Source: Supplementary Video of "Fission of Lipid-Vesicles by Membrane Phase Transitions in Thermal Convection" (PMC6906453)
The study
The authors use giant unilamellar lipid vesicles (up to about 100 µm across, no living cells) as simple protocell models and ask how flow and a temperature gradient act on them. The main lipid is DPPC, whose membrane switches between a gel-like phase (cold) and a fluid phase (warm); some samples also contain DPPG. The exact mixture in this movie is not stated.

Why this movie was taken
To follow one vesicle closely. Vesicles are drawn by pressure through a flat glass capillary (200 µm by 2000 µm) with a parabolic flow profile. Copper blocks and a Peltier element make a hot section followed by a steep drop to a cold one; vesicles enter below the transition temperature, are heated above it, then cooled below it. Greyscale fluorescence microscopy; the dye is not named in the main text. The stage is moved by joystick to keep the vesicle in view and the movie was stabilised afterwards, so the picture shifts within black borders. No clock, temperature readout or scale bar is visible in the two frames checked; frame interval unknown.

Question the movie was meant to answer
What, if anything, happens to a single vesicle as it is carried through the temperature profile under flow?

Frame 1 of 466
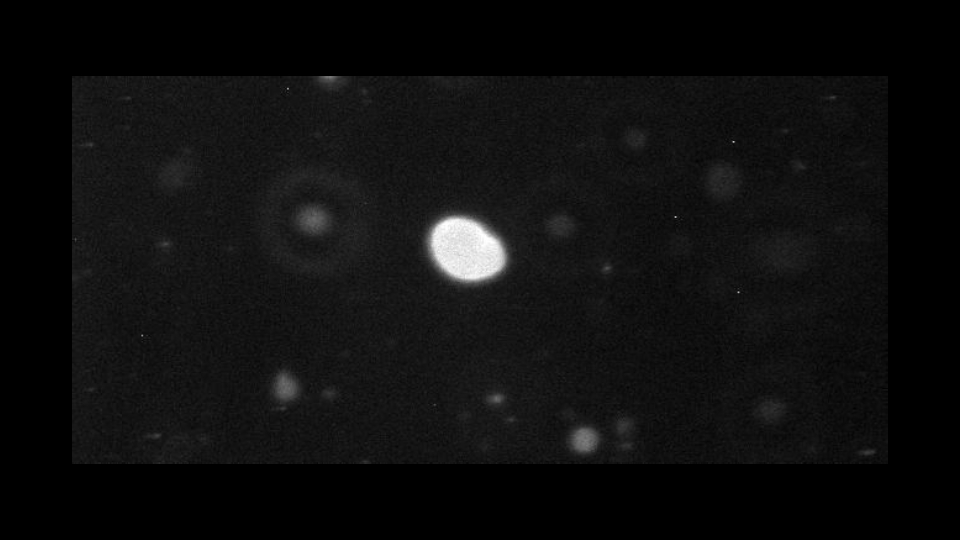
The system is a protocell model: a closed bilayer, mainly DPPC, around a watery interior, with no proteins, cytoskeleton or metabolism. Its shape must come from physics: membrane area against enclosed volume, bending stiffness and the forces of flow. Pure DPPC is known to melt near 41 °C. Below that, its chains pack into a stiff gel that barely flows; above it they disorder, the bilayer softens, and its area grows by roughly a fifth or more while the trapped water volume changes little. Heating should therefore give the vesicle spare membrane, and cooling should take it back. The experiment asks whether that cycle, with shear from the parabolic flow, deforms, divides or breaks the vesicle.

Here the tracked vesicle is a single intact body, slightly elongated, with a shallow flattening or dent on one side. A taut fluid vesicle would round up, so it already holds some area beyond a sphere's, or a stiff membrane is keeping an irregular shape. The second fits entry in the gel state, but one frame cannot show the phase or temperature. Fluorescence fills the whole outline, suggesting dye inside, although out-of-focus membrane or inner lipid could contribute. Dimmer, mostly defocused bodies around it are probably smaller vesicles and lipid debris at other depths.

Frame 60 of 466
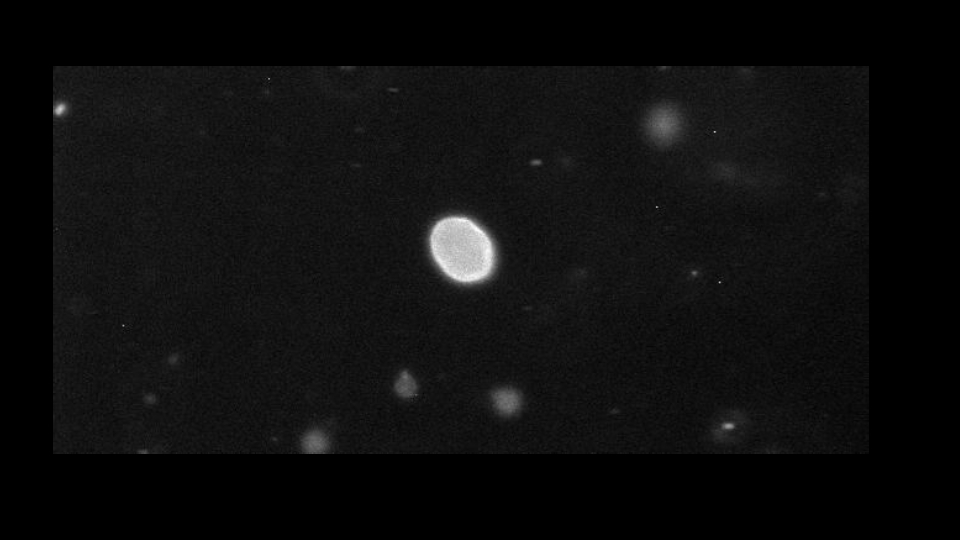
The vesicle is tumbling in the flow like a nearly solid body, with no lasting deformation. Its outline swings from one tilt to the opposite and back, and by frame 50 the dented profile had returned almost exactly as in frame 1, before turning away again to leave the smooth oval here. The extent across the flow stays nearly constant while the extent along it changes, so the vesicle probably turns about an axis across the channel, driven by shear through the capillary's shallow depth. Neighbours slipping past at different speeds fit that velocity gradient.

A persistent dent suggests a stiff, gel-like membrane: a soft fluid bilayer would more likely relax it or circulate around its contents. Tumbling alone is not proof, since fluid vesicles can tumble too. No bud or rupture is visible.

The rim now outshines the interior, so I would revise the earlier reading: the dye is probably mainly in the membrane. Overall dimming may be bleaching.

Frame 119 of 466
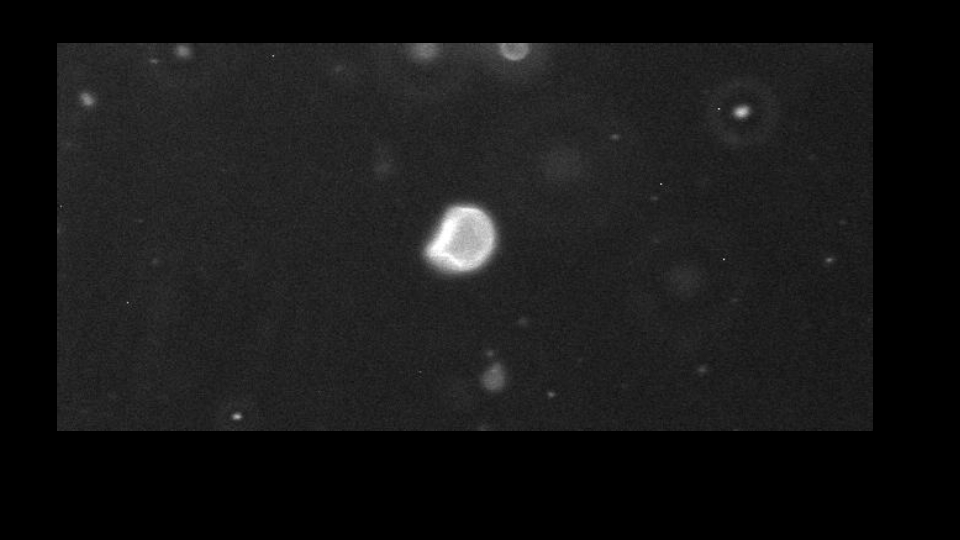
The vesicle is still tumbling, but it now shows a sharper indentation than before: a concave face bordered by a bright crease that ends in a pointed corner. Between these views it passes through smooth ovals and a nearly round profile, with hollows appearing on different sides. It is therefore probably an irregular shell with one or more buckled facets, and its rotation may be less simple than one axis across the channel. The crease is probably bright because folded or steeply angled membrane stacks dye along the line of sight.

Such a sharp corner favours a stiff, gel-like bilayer, since a fluid membrane usually smooths high curvature. The dent may have deepened, perhaps as heating begins to free membrane area, but a new viewing angle could explain it equally well. No neck, bud or rupture is visible.

The vesicle and the background have both brightened, so the earlier dimming was probably not mainly bleaching; a change in focus or illumination is more likely.

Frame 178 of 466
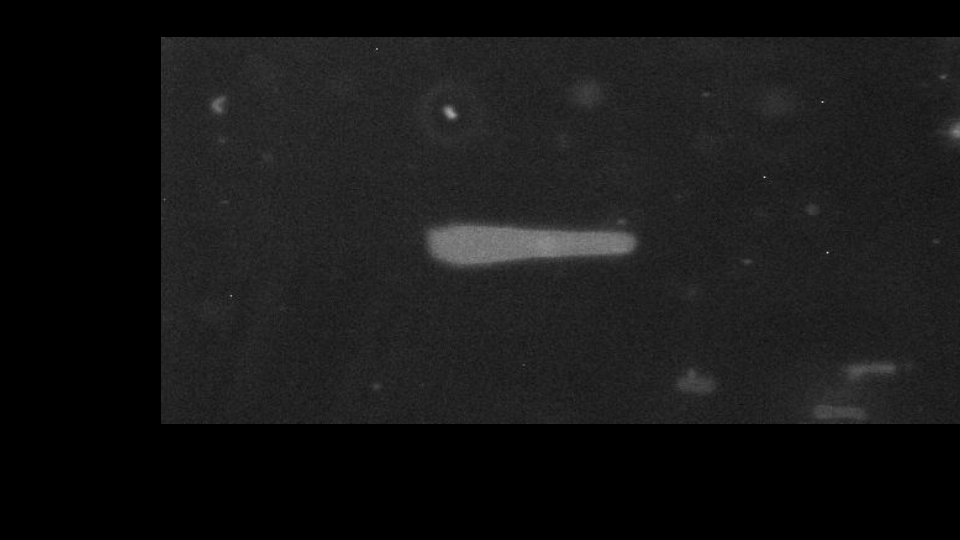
The membrane has most likely melted, so the vesicle now yields to the flow instead of tumbling through it. Its creased profile gives way within about ten frames to a smooth oval roughly twice as long, then to a slender body almost three times the original length and aligned with the flow. Such smoothing and stretching suggest a soft bilayer with spare area. Thermal expansion probably supplies some of this, but seems too small alone; the old dents and folds likely held the rest.

Lengthening then nearly stalls, perhaps as spare area is used up, while the shape becomes lopsided: one end stays broad and the other narrows into an almost parallel-sided tail. Contents may be shifting toward the broad end under uneven shear or membrane tension. This could precede budding, but no closed neck or separation is visible.

Some neighbouring vesicles are also rod-like, favouring a shared effect of heat and flow; a compact speck nearby argues against motion blur.

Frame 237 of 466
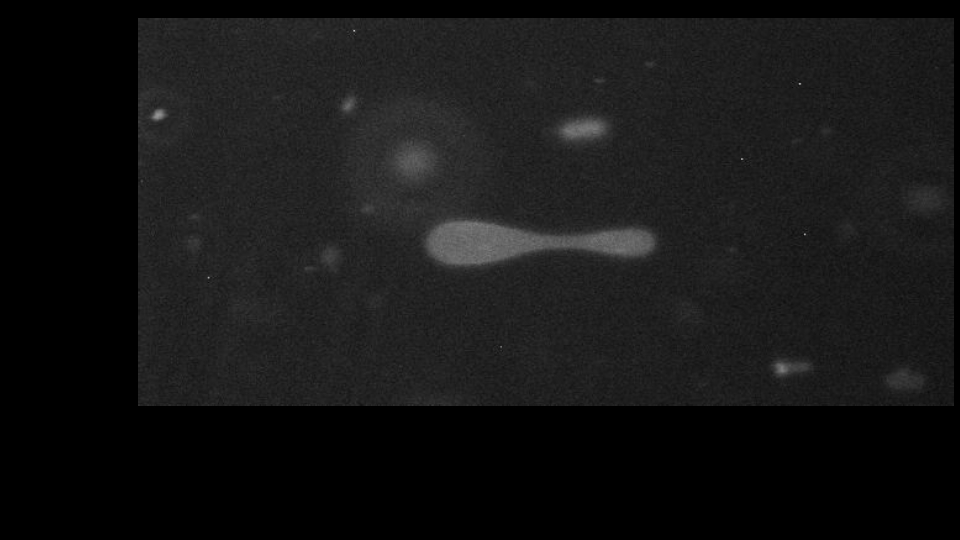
The melted vesicle is being reshaped from a tailed body into an uneven dumbbell: a waist forms partway along the tail and narrows steadily, down to roughly a third of the broad lobe's width. The tail's end swells into a rounded smaller lobe, so fluid is probably being squeezed from the waist into both ends. The vesicle stays aligned with the flow while this progresses, so a new viewing angle is an unlikely explanation.

The smooth lobes and continuing change suggest a still-fluid bilayer with low resistance to bending. Shear probably stretches it, while tension or a preferred membrane curvature could favour the neck; in other studies, stretching flows turn floppy vesicles into similar dumbbells. The vesicle also lengthens by about a tenth, and a dumbbell needs extra area for its volume, so my suggestion that spare area was running out now looks doubtful.

The lobes remain joined, with no division; whether the lumen is continuous cannot be resolved.

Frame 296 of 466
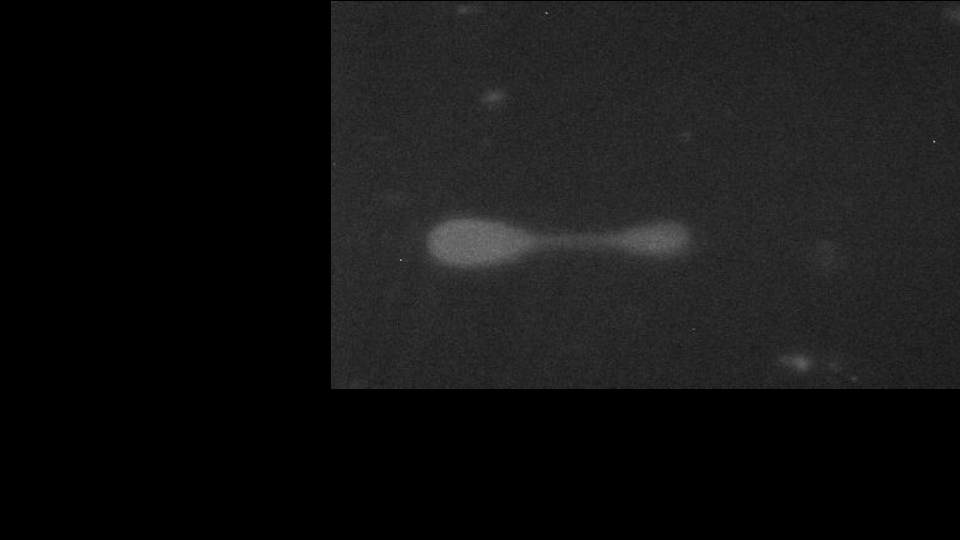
The vesicle is still being drawn out, and most of the change is in its neck: the short waist becomes a longer, nearly even tube while both lobes persist. Total length rises steadily by about an eighth, much more slowly than the first stretch after melting, and the broad lobe hardly changes. Lipid and fluid probably flow slowly along the neck, as a fluid bilayer allows; a gel membrane should resist this. Shear pulling unequally on the lobes could drive it: one neighbour overtakes the vesicle while another falls behind.

The tube has not broken into beads, so membrane tension is probably low, with bending stiffness helping to keep it smooth. Its dimming fits a thinner neck, but defocus in the later views makes its width unreliable.

A faint blob that slides along the vesicle's side is a passing neighbour, not a bud. The lobes remain connected, with no sign yet of division or of cooling back to gel.

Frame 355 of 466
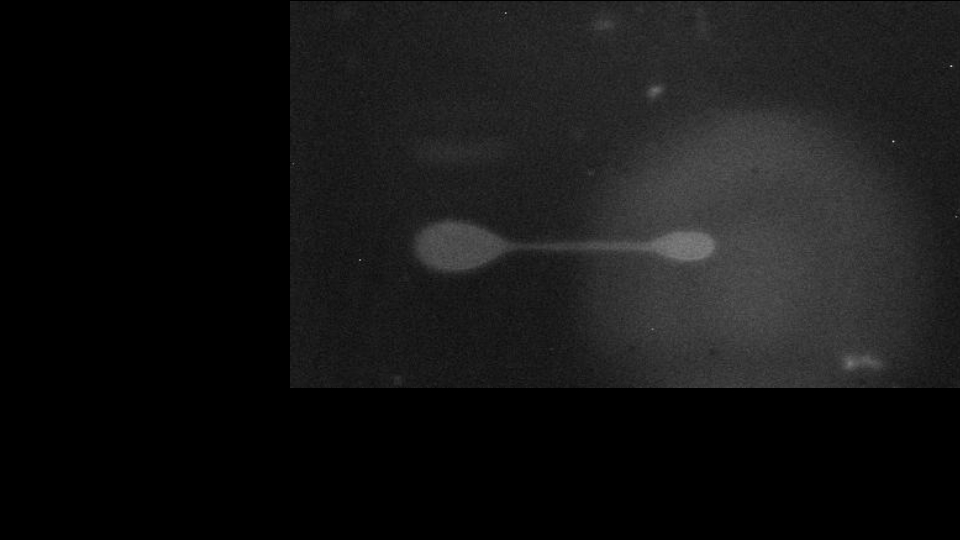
The vesicle is turning its dumbbell into two compact lobes joined by a long, thin tether. The neck grows by roughly 70%, but the whole vesicle lengthens by only about 15%, because the tether also extends at the expense of the tapered shoulders. The broad lobe becomes a shorter, rounder teardrop and the smaller one a compact oval. A narrow tube stores much membrane around little water, so the vesicle's spare area is probably moving into the tether as fluid drains back into the lobes.

Lengthening slows and nearly stops by the end. Rounder lobes and a thinner tube would fit rising tension, although sharper focus exaggerates the thinning. Weaker stretching or stiffening on cooling could also slow it; the frames cannot separate these.

The even, unbeaded tether still joins the lobes, with no visible division. The smaller lobe's brightness is partly background from a large defocused body, rather than accumulated dye: the broad lobe brightened in the same way a few frames earlier as that body swept past it. It moves by more than a quarter of the vesicle's length per frame while most neighbours shift by only a few percent, so it is probably fixed to the channel wall and shows how fast the vesicle itself is being carried.

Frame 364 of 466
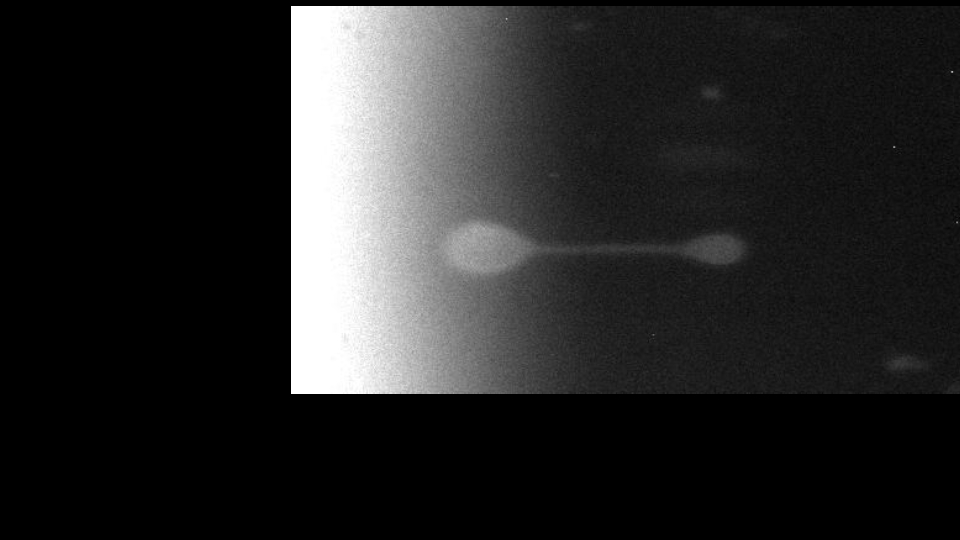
The vesicle holds its shape while being carried along: both lobes, the tether and the total length stay the same to within a few percent. Its elongation has therefore stalled, probably because stretching is balanced by membrane tension, or because the bilayer is beginning to stiffen. A static outline cannot separate these, and an unbroken tether would persist in either case.

A straight, very bright border now sweeps toward the broad lobe. It spans the field and approaches far faster than the nearby vesicles drift, at about the speed of the large defocused body that has just left, so both are probably fixed parts of the device; the border may be where one thermal section meets the next. The vesicle then appears to travel broad lobe first, with the small lobe trailing. Most neighbours slip backward, which fits a position in the faster part of the flow. The broad lobe's brightening is added glow, not new dye.

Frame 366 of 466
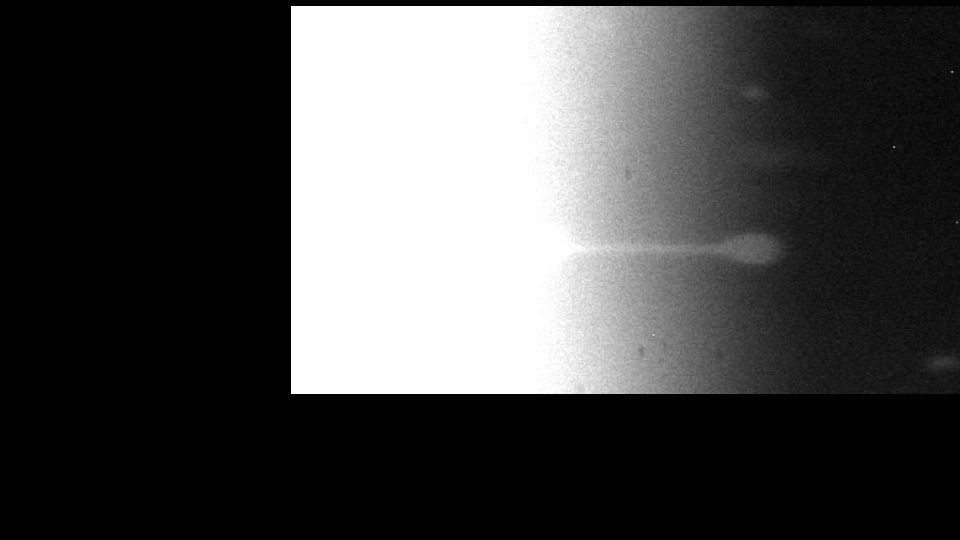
The vesicle shows no detectable change of shape as its broad lobe is carried into the bright zone. The tether and small lobe keep their lengths to within a few percent, and the tether still flares into the broad lobe's shoulder where that lobe meets the glare. The lobe itself is lost to detector saturation, so its disappearance is not evidence of bursting or detachment, though neither could be seen there now.

The border covers roughly half the vesicle's length in two frames while nearby vesicles barely shift relative to it. This supports a fixed device edge, and shows that transport is now far faster than the slow drawing-out of the neck. The membrane has therefore had little time to remodel, so an unchanged outline says little about whether it is still fluid or has begun to stiffen. If the edge marks a thermal boundary, the lobes may briefly be at different temperatures, but glow alone does not report temperature.

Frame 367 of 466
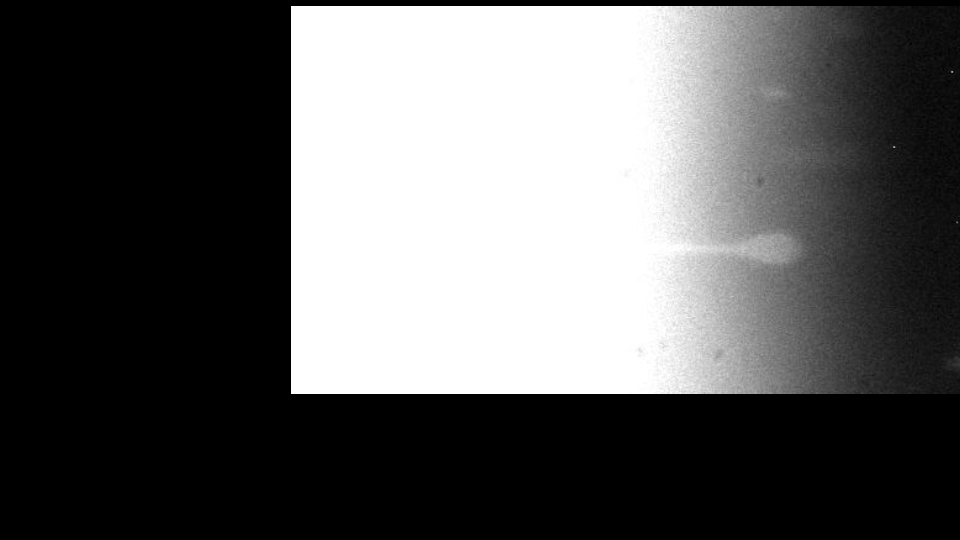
The vesicle is still being carried into the bright zone without a detectable change of shape. The trailing small lobe keeps its length and width to within a few percent, and its tapered shoulder still runs into an unbroken, unbeaded tether. Roughly 40% of the previously visible tether has passed into the glare, so its apparent shortening is saturation rather than retraction. The small lobe's brightening is added background, not dye.

The nearest neighbour keeps almost the same spacing from the small lobe, while the border's whole brightness profile shifts past both by more than the lobe's own length. That supports the vesicles being swept together past a fixed part of the device, rather than the glow simply intensifying.

A single frame is probably too brief for lipid or fluid to redistribute along the tether. This therefore neither shows nor excludes stiffening on cooling, and the fate of the hidden broad lobe remains unknown.

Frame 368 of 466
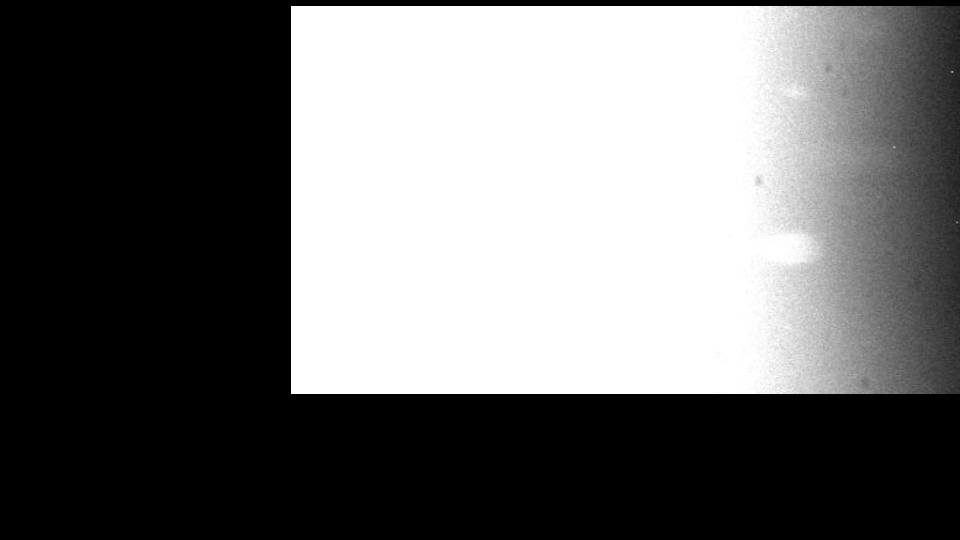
The small lobe is still being carried into the bright zone without visible rupture or collapse. Its rounded trailing end and its width across the flow persist to within the uncertainty added by glare. The tether and most of the shoulder are now saturated, so the frames cannot show whether the lobes remain joined.

The lobe and its nearest neighbour shift together while the border moves several times farther past them, again indicating shared transport past a fixed device feature. The lobe now looks white against grey, but it has simply reached the detector's limit before its surroundings have. Up to the previous frame its excess over the nearby glow had stayed about the same while that glow rose several-fold, which is what added background does; dye gain, or extra light exciting the dye, should have raised that excess. The neighbour brightens in the same way. Neither the rounded outline nor the brightness reveals the membrane's phase.

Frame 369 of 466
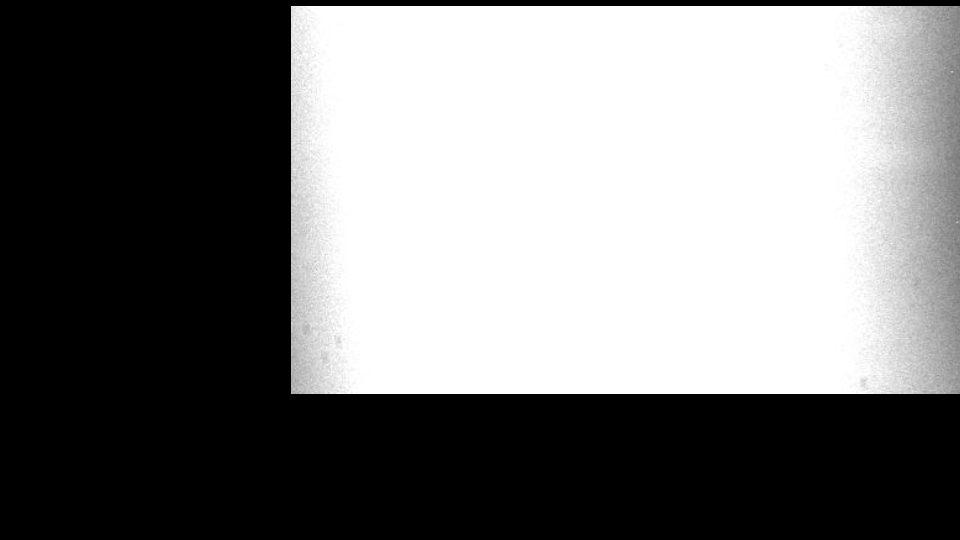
The whole vesicle is now hidden by saturation, so this interval says nothing about whether it deforms, divides or stiffens. The trailing end of the small lobe, the last visible part, and its nearest neighbour have both disappeared as the bright border advances past them. This is the continuation of their passage, not evidence of rupture.

The far side of the glare has now appeared ahead of the vesicle, with dimmer background beyond it. The bright zone is therefore a strip narrower than the field, not the start of a uniformly bright section as I had allowed; it could be a block edge or a gap between thermal sections. No vesicle is visible in the dim margin ahead, but the broad lobe may simply still lie within the strip. If the strip marks the drop toward the cold section, what matters is whether the lobes emerge still tethered, separated or altered by cooling.

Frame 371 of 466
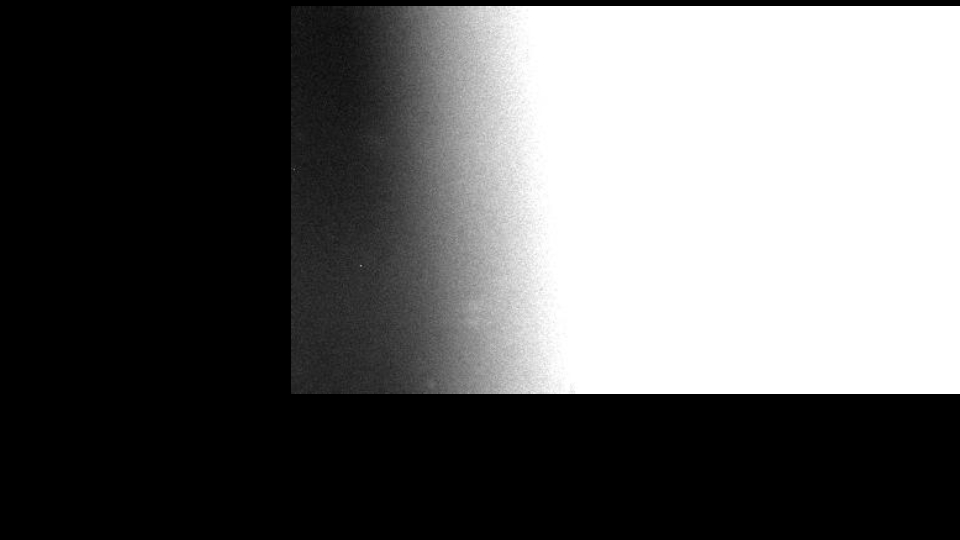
The tracked vesicle is still not visible, so its response to this stretch of the temperature profile remains unknown. The bright strip keeps sweeping back past the field at a roughly steady rate, which implies that vesicle and stage continue to advance quickly relative to a fixed device feature. Much more of the dim section ahead is now exposed, but no lobe or tether has clearly emerged there; the vesicle probably still lies within the saturated strip.

Two very faint, diffuse patches near the leading edge of the glare could be defocused vesicles or lipid debris. They have no traceable history or recognisable outline, so they cannot be read as fragments of a divided vesicle. The dark background ahead may mark the next thermal section, but it does not show that cooling or gel formation has begun.

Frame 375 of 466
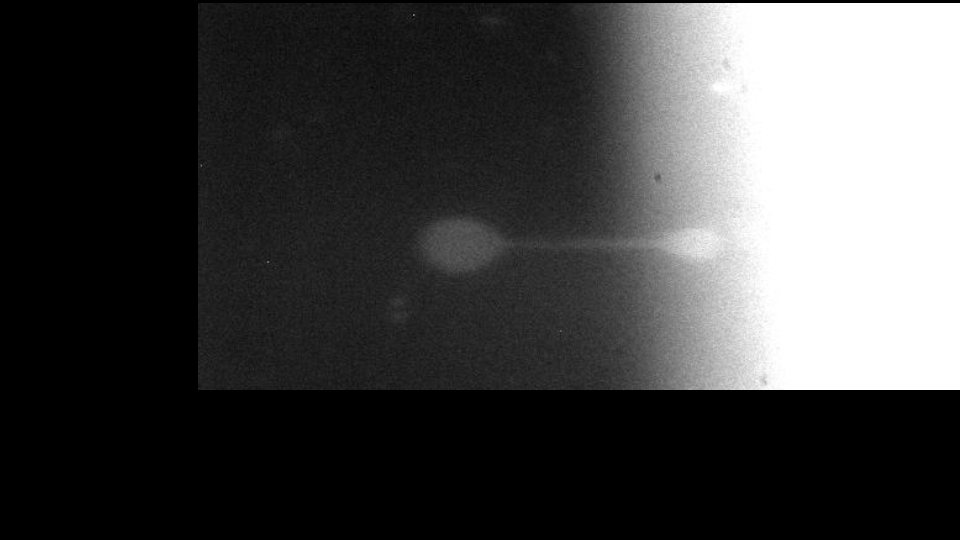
The vesicle has come through the bright strip as one connected body. Its broad lobe emerges first, then a straight tether, and finally the rounded small lobe, still within the fading glow. It therefore neither burst nor divided while hidden, although fluorescence cannot show whether the tether's lumen is open.

The broad lobe keeps nearly the same length and width as it emerges, but its shoulder becomes slightly blunter, meeting the tether more abruptly. That would fit a little more fluid or membrane being redistributed in a still-mobile bilayer, though the changing background makes this weak evidence. Cooling should shrink membrane area and stiffen it, but no wrinkling, tether beading or other clear response appears yet.

The broad lobe dims sharply on leaving the strip, yet its excess over the surrounding glow is about the same as before it entered, so the glow was simply added to it and the dye has not visibly changed. The vesicle gains steadily on the two faint patches noted earlier, by about 5% of its length per frame. They are probably slower, defocused vesicles or lipid ahead of it rather than anything it shed.

